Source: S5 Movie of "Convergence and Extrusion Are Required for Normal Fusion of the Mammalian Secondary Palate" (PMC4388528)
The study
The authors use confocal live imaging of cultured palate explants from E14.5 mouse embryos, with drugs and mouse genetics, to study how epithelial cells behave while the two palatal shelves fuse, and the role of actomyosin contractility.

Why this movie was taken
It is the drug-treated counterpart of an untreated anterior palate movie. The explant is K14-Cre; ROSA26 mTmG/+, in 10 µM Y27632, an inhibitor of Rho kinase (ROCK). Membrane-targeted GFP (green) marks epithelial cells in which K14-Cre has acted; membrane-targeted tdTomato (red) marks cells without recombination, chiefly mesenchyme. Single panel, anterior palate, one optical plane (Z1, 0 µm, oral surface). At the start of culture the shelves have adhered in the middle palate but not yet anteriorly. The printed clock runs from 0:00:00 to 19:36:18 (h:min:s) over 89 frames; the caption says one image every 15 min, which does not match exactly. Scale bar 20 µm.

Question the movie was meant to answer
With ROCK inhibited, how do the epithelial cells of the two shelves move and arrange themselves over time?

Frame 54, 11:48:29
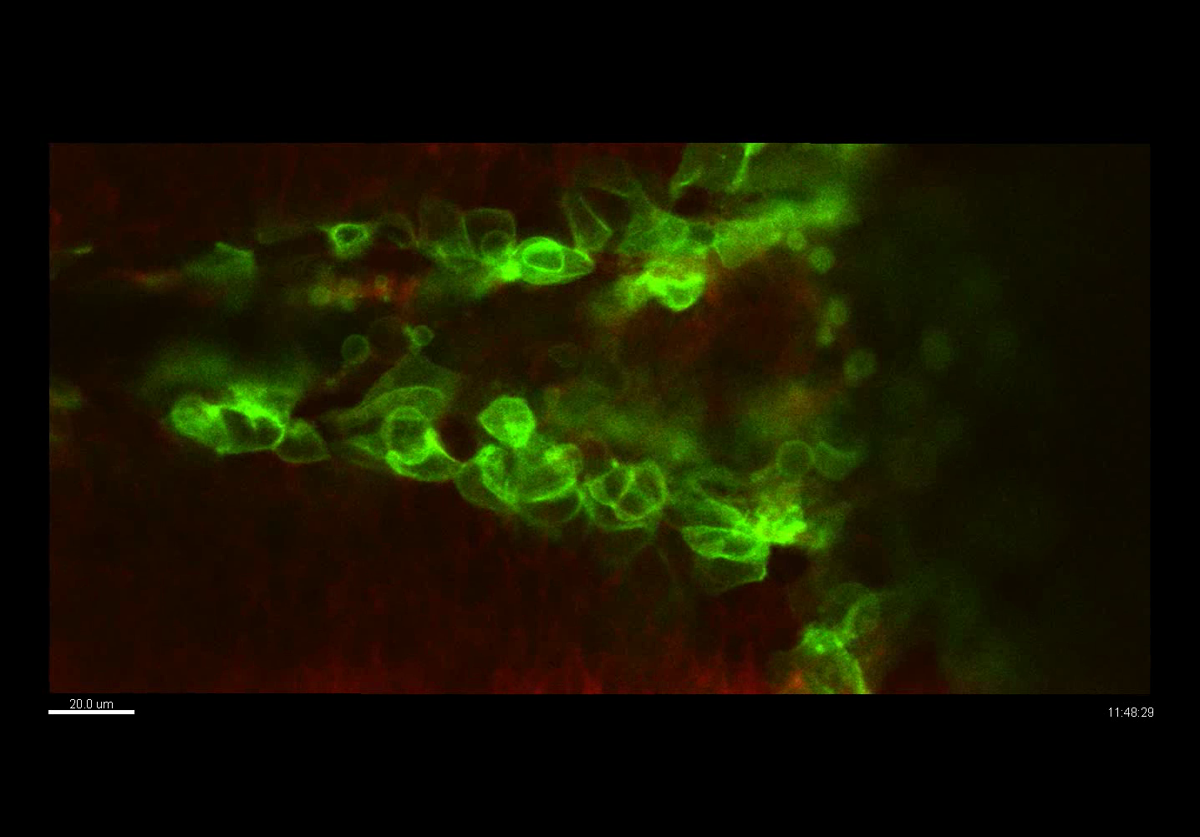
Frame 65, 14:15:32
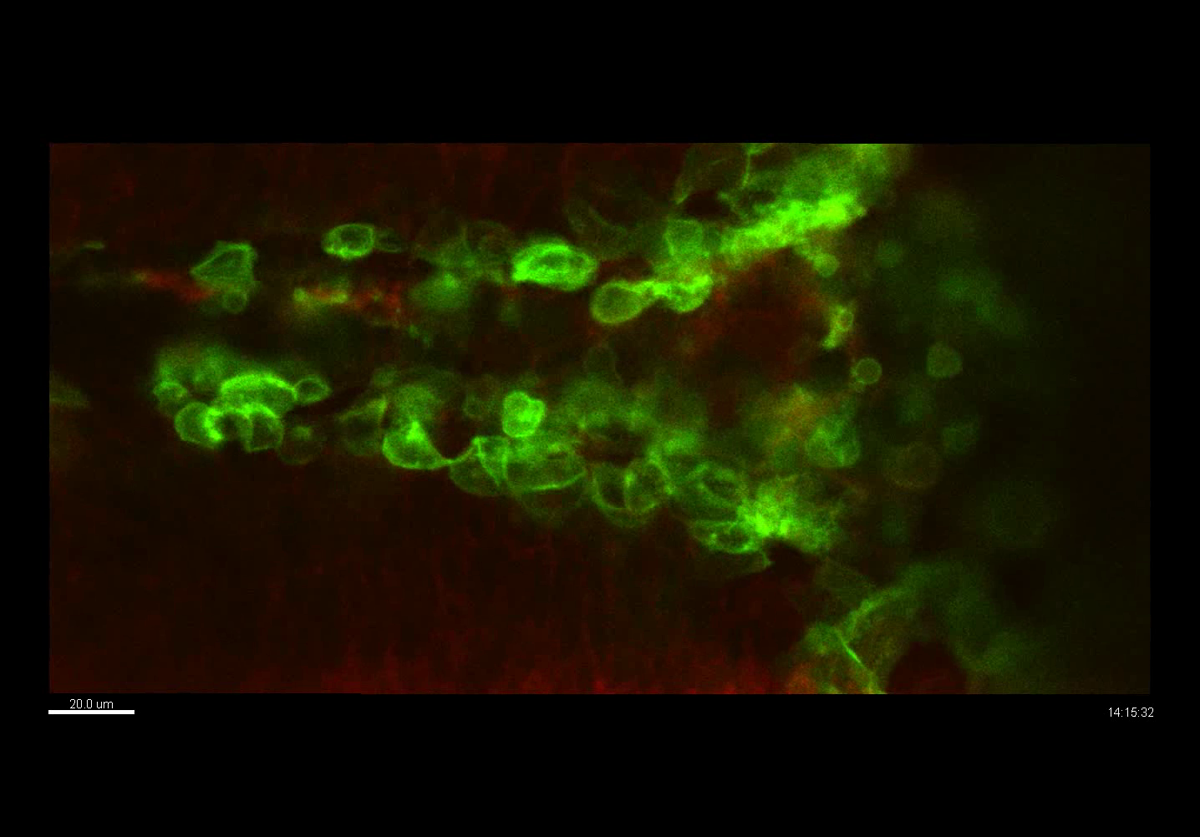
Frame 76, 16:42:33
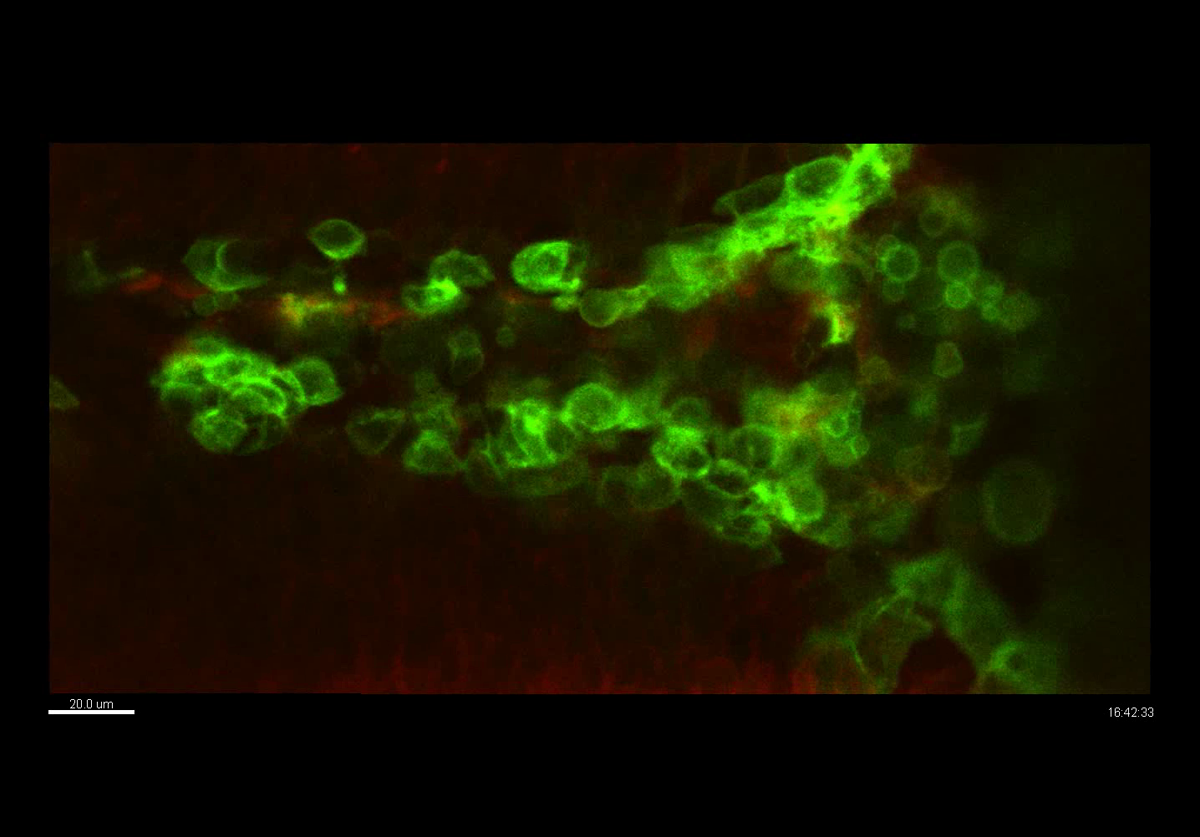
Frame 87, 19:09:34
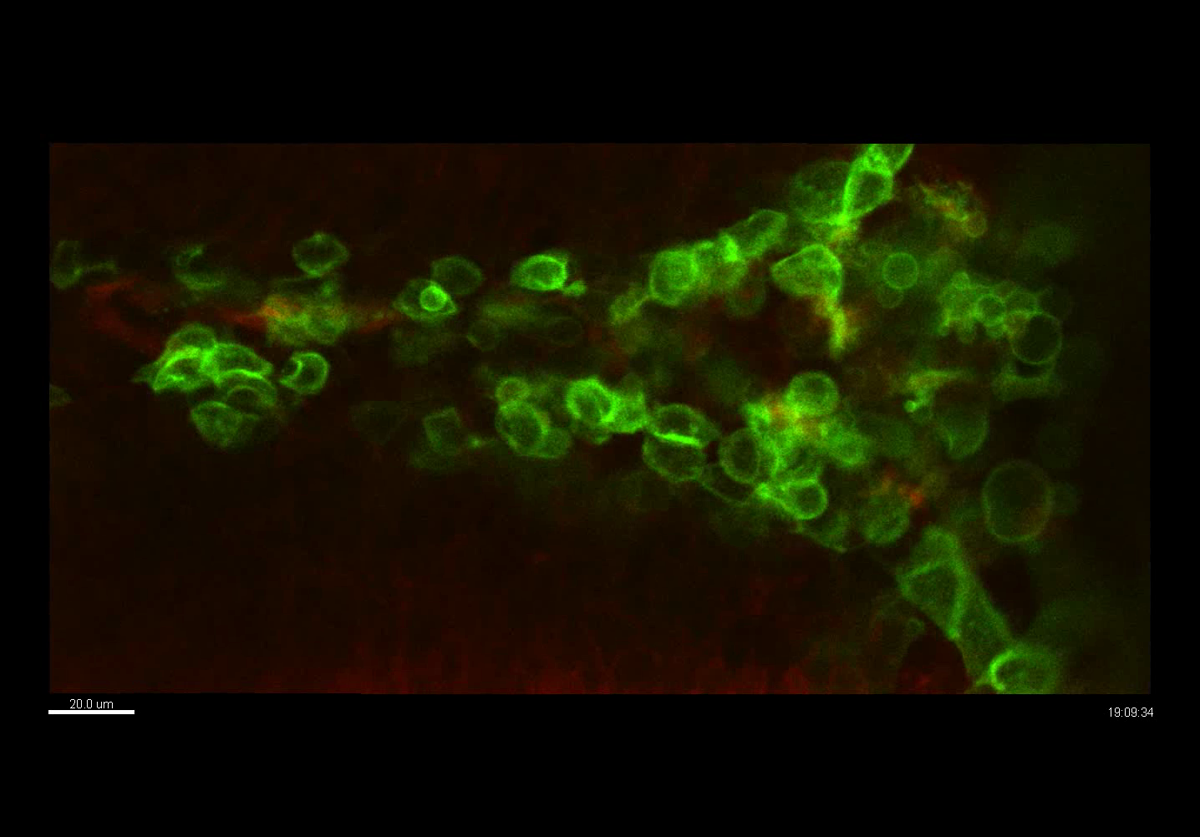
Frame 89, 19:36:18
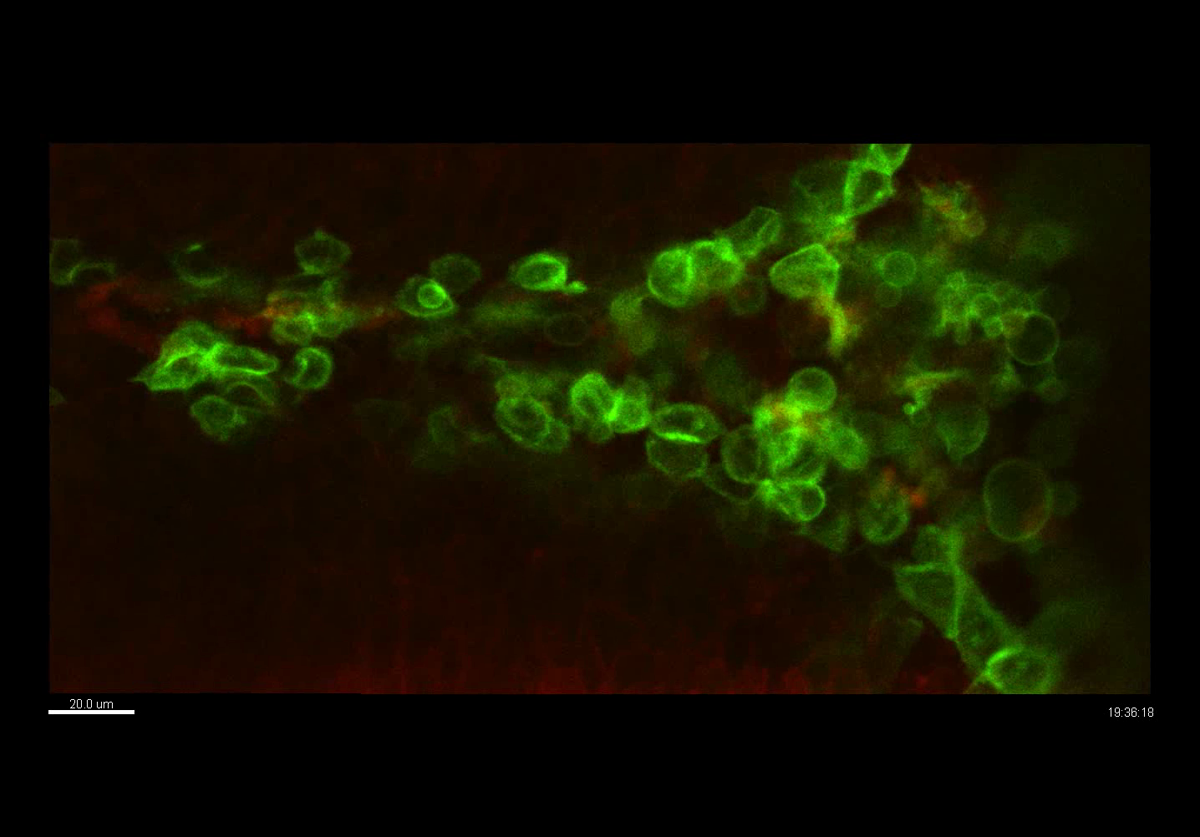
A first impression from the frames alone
A transverse column of GFP and tdTomato material grows across the open wedge, at a second near-contact site away from the narrow end. Frames: small bright pieces appear off the opposite epithelium around frames 53-61. They become a strand pointing at the other shelf, and by about frames 76-81 the strand joins a cell of the opposite row. A mixed GFP/tdTomato patch on the trailing heap faces it, and round cells fill the space beside it. At the end only about one cell diameter seems to separate them in this plane. The notes follow contact only at the narrow end. Known: shelf epithelia can send superficial cells and protrusions toward each other before seam formation. Inference: without ROCK, epithelia may start bridging by a discontinuous cell chain ahead of the zipper point, leaving a pocket behind. Material coming into focus could mimic this growth.

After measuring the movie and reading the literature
Apparent bridge growth is a rising focal level
A strand of cells that seems to grow across the gap between two drug-treated palate halves was, at least in its brightest piece, already there about 10 micrometres deeper hours earlier, and came into view as deeper tissue entered the one plane shown.

The first reader saw a column of green and red material grow across the gap between two palatal shelves treated with a ROCK inhibitor, and suggested that the epithelia were bridging at a second site.

Limits first. There is one treated explant, no full stack, no junction marker, and the depth comparison was made by eye. Two of four ways of finding the strand's tip show a small advance of 1.7-2.5 um after frame 60, mostly after frame 82; the other two show under 0.3 um. So a slight late extension in this plane is not excluded.

Something does appear. A bright mixed-colour piece, a few beads and a cell beside the opposite cord become visible between about frames 40 and 84. The piece brightens nearly five-fold while its outline tightens. The apparent join to the opposite row occurs as blurred cells sharpen in place. The gap to the trailing heap narrows from 11.2 to 5.2 um, or to 1.7 um at a lower threshold, but never closes.

Most of this is explained by depth. Figure 4 shows deeper planes of the same explant, and 7 of 7 landmarks I compared are clear 10 um deeper hours before they are clear in the movie's plane. The bright piece is at depth by 4 h and sharp in the movie only at 13-14 h. By 12 h the deep plane has the strand, facing patch and pocket that the movie shows at 18-19 h. At 0 h the deep plane shows only blur at the site, so a chain may have formed at depth during the first hours; that is untested. The rise, roughly 1 um per hour, is inferred, and its cause, tissue movement or stage drift, is unknown.

Bridging at intervals is neither new nor drug-specific: 2 of 2 untreated movies opened show bridges or contact protrusions, and the source paper describes them and compares them to buttoning. Its fixed Y27632 explants keep a multilayered seam, but it gives no bridge count. The nearest other paper opened, PMC6562562, tests Y27632 on single shelves and does not bear on the gap. By the paper's orientation the wide end faces the adhered middle palate, so 'ahead of the zipper' is doubtful (inference).

What is left is one untested idea: a bridge that stays unfilled without ROCK. Verdict: the growth seen in this plane is mainly an effect of viewing one plane (about 90%).

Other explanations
1. New strand growth in this plane by active bridging: for, fixed thresholds move 1.7-2.5 um and the gap narrows. Against, the piece is at Z3 by 4 h, and the half-maximum and steepest-edge tips do not advance. About 5%, perhaps as a small late extension.
2. Real bridge formation, but deeper and earlier (0-12 h), then carried up: for, only blur at Z3 0 h, piece at 4 h, fuller chain at 12 h. Against, untested, since Z3 may itself be receiving tissue from below. Compatible with the main explanation; about 25%.
3. Identity, debris or extruded cells versus a true epithelial bridge: irregular mixed-colour piece and small spheres, no junction resolved, gap not closed, against cells adjoining at the cord end. Near 50:50; needs junction staining.
4. Epithelium-specific oral displacement rather than whole-specimen drift: the paper reports it reduced with Y27632; untested here. About 20% as a contribution.
5. Display or bleaching change: whole-frame green 28-31 over f53-81 against a nearly five-fold local rise. Under 3%.

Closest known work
Nearest: PMC4388528 (opened; the source). Same: separate, mixed green/red bridges at intervals in untreated anterior palate (S1). Different: no bridge claimed with Y27632.
PMC6562562 (opened): unpaired K14-GFP shelves; Y27632 reduces epithelial migration and mesenchymal exposure; cites the source's bridges; no paired gap.
PMC9188751 (opened): later seam removal by streaming trails and islands, no protrusions seen; not initiation.
PMC13680966 and PMC7008250 (search abstracts only): buttoning in chick and zippering in mouse neural tube; different tissue.
Left as new: nothing established; only the untested idea that a bridge persists unfilled when ROCK is inhibited.

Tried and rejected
My first draft said the tip did not advance at all; that held for the half-maximum tip only. With four definitions, two give 0.05-0.28 um and two give 1.7-2.5 um, so the claim is narrowed. Focus emergence does not run as a clean sweep: the bead at x 825 rises later (f62) than the piece at x 838 (f57), and the lower flap (f76) later than the farther vesicle (f73). Global brightness as cause: rejected. Drug-specific bridging: rejected, untreated S1 has bridges. Bridge ahead of the zipper: doubtful, since the paper's labels (Figs 1K, 4N) put posterior, toward the adhered middle palate, on the right (inference; S5 itself carries no axis label). Numerical matching of figure panels to frames: could not be run. Z-drift against a fixed reference: could not be run.

